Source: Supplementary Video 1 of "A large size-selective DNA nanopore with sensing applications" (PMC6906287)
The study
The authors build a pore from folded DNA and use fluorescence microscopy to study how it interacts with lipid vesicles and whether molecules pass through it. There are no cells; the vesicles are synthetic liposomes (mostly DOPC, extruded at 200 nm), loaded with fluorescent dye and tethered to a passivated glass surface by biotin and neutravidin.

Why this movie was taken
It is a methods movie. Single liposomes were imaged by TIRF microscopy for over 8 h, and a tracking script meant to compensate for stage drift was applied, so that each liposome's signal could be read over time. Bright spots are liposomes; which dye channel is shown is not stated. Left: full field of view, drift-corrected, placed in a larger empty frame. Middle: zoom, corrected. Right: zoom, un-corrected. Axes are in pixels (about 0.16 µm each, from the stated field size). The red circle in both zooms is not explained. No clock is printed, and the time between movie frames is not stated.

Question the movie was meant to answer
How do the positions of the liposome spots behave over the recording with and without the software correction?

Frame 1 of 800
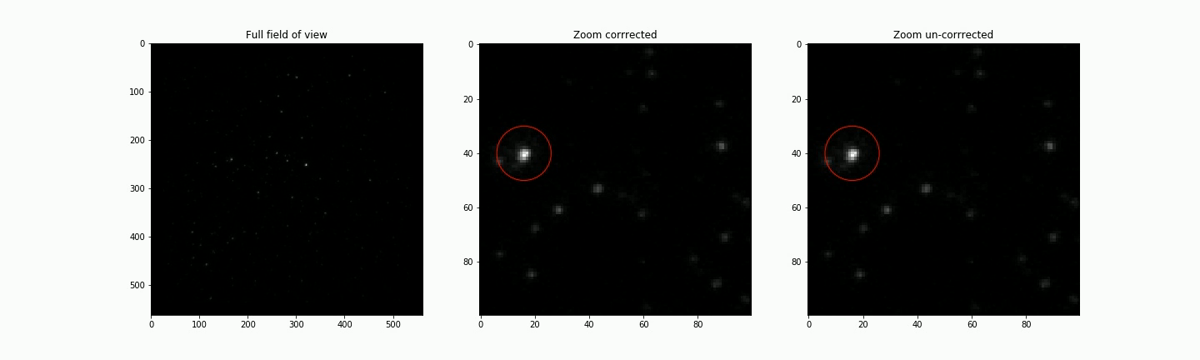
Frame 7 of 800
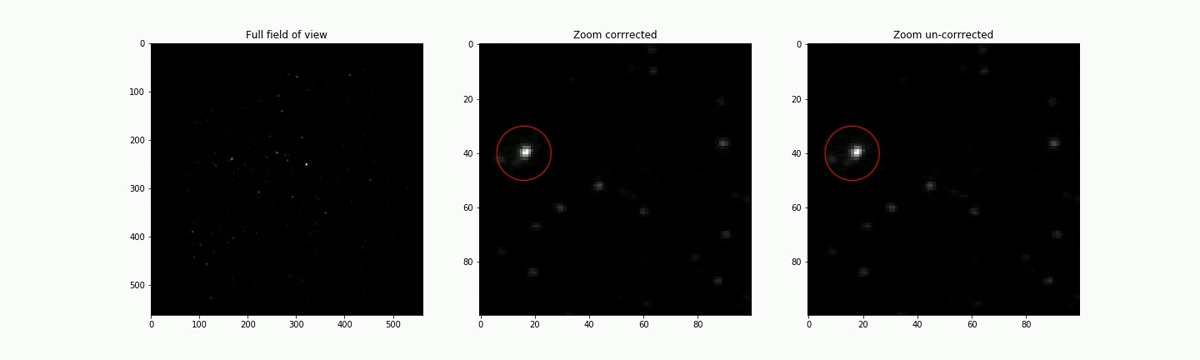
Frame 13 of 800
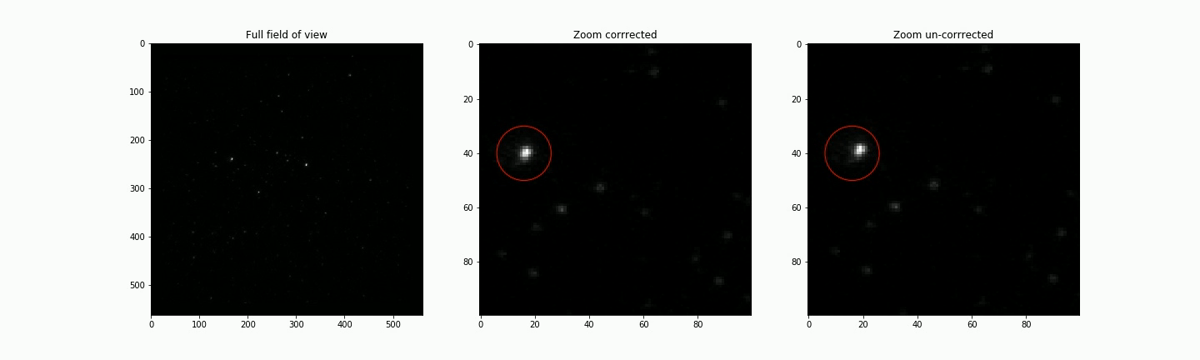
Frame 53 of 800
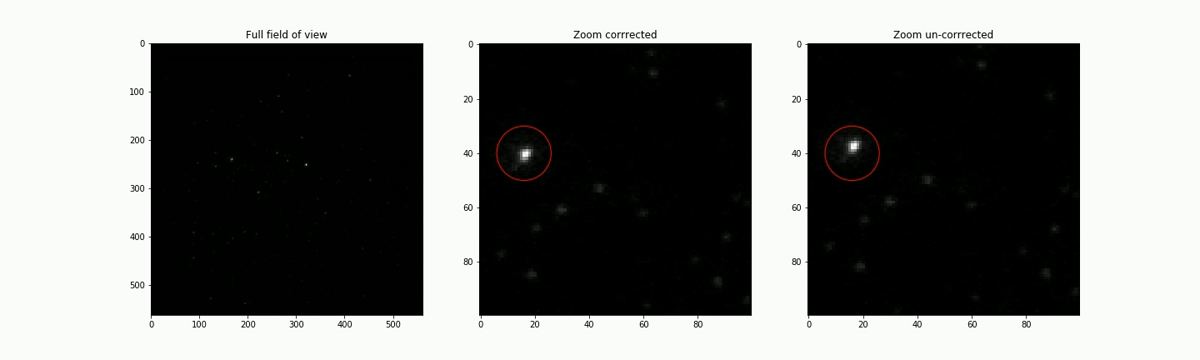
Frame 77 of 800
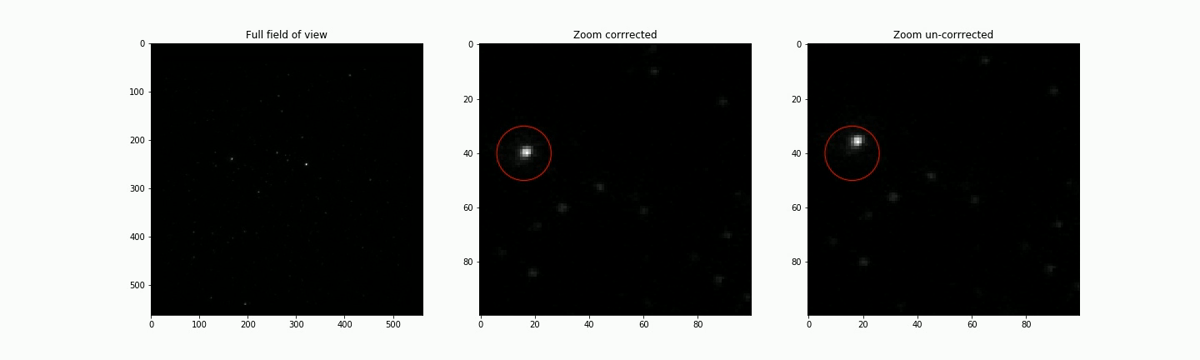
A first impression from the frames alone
Synchronous early loss of about a third of the brighter liposomes, then almost none. Seen: in the followed set, seven of 24 brighter, well-separated liposomes go dark within a few frames and do not return, while survivors step down by unequal fractions. No followed liposome vanishes in the remaining ~790 frames. Known: independent bleaching or leakage with one fixed rate would spread losses over the movie. Inference: either a brief shared event (fluid exchange, pore addition, illumination or focus change) or a fragile subpopulation (poorly sealed, weakly tethered or weakly loaded vesicles) that is used up quickly. The lost vesicles lie among survivors, which argues against a local sweep or bubble.

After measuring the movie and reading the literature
Some tethered liposomes go dark early together
Within the first few minutes of an hours-long recording, 11 of 112 glowing lipid bubbles on the glass went dark, against 3 of the remaining 101 later, and most others dimmed at the same time; the start of fluid flow is a likely but untested cause.

The cause of this event could not be tested: there is no flow log, second channel, control movie or raw intensity. What follows is one field in one movie.

The movie shows dye-loaded liposomes tethered to glass and imaged for more than eight hours. Several go dark almost at once near the beginning. In the zoom, three of 20 measured spots, and the neighbour at the circle's rim, vanish between frames 5 and 11 and do not come back; one was the second brightest measured. Both the corrected and un-corrected zooms show it, so the tracking did not cause it.

The size of the effect needs trimming. Seven of the 24 brightest spots in the full field are lost, as the reader counted, though two leave 15-25% of their light. Of 112 detectable spots, 11 are lost, or 10%; four of those are dim and noisy. Losses spread over about six frames. Later losses are rare but present: three of 101 survivors, and one faint spot in the zoom. A constant rate fits this poorly.

Survivors dim at the same time relative to the bright reference, to a median of 0.53, then return to about 0.64. The plateau does not last: after frame 400 the median falls, to 0.36 at the end. In the full field, scaled to another spot, the early step is smaller. It differs between vesicles in the full field, but the zoom barely supports that. Spots keep their width, and neither step nor losses follow position, which argues against defocus, a light gradient or a bubble.

The paper offers a likely cause. Fig. 5b marks nanopore flow-in at about 0.1 h, beside a fall in both dye signals, and Supplementary Fig. 27 has falls or dips at about 0.1-0.15 h. Frames 9-11 lie at 0.09-0.13 h if the frames evenly span the recording. Against this, the red trace of Supplementary Fig. 27c, the upper trace of Supplementary Fig. 28 and those of Supplementary Fig. 29 show no clear early step. That the movie comes from the three-colour assay is inferred from the drift script.

I favour, at about even odds, a start-of-flow disturbance that removed or broke weakly held vesicles. Pore emptying is less likely, given a docking lag of 1450 s and ATTO 655 leakage in 4% of vesicles, but is not excluded; nor are poorly sealed vesicles.

The paper plots the survivors' early fall without comment; I did not find the vanishing reported. Its value is a caution: treat the first minutes separately when counting losses.

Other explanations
1. Optical or focus change at assay start: about 25% for the common dip, under 5% for the losses. For: shared timing, partial recovery. Against: width constant, step not spatially smooth, losses permanent.
2. Rapid pore-mediated or osmotic emptying: about 20%. For: two lost spots keep a residue; losses lean to brighter spots (not significant) and the paper says pores prefer larger liposomes (Supp. Fig. 21 caption). Against: 4% of SUVs show ATTO 655 translocation over a whole experiment; docking lag 1450 s; most bright lost spots leave none.
3. Unsealed vesicles, aggregates or outside-bound dye washed off: about 20%. For: a fragile subset used up quickly. Against: includes some of the brightest spots. It overlaps with the favoured account and cannot be separated from it without a membrane dye.
4. Photobleaching: under 5% for the abrupt losses; it may explain the survivors' slow late decline, and part of their early fall.
5. Autoscaling: can move the common level, cannot remove single spots among survivors.

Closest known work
Nearest opened: PMC6906287 (source). Same assay; it plots an early fall in traces of surviving liposomes. What is left is a count of vesicles that go dark at the start, 11 of 112 in one field. PMC12800489 (opened, passages): liposomes tethered to glass and washed before TIRF to remove unbound ones; no time course of loss seen. PMC12489898 (opened, passages): biotin-tethered single liposomes under pore-forming proteins; no start transient in the passages returned. PMC9280716 (not opened, search abstract): single giant-vesicle leakage events under peptides. PMC12415194 (not opened, search abstract): graded versus all-or-none leakage by a peptide. Wash-off of loosely held particles is an expected practical matter (established knowledge, not a cited test).

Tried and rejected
Black level as an absolute scale: rejected, the zero padding changes with it. Defocus: spot widths constant. Sweep, bubble or illumination gradient: no spatial correlation. Tracking error: both zooms agree. Strict synchrony: losses span about frames 5-11. 'None later': 3 of 101, plus one faint zoom spot. Size-selective loss: p = 0.056, not claimed. Survivors stable for the whole movie: rejected, the median declines after frame 400. First photometry run printed nothing.

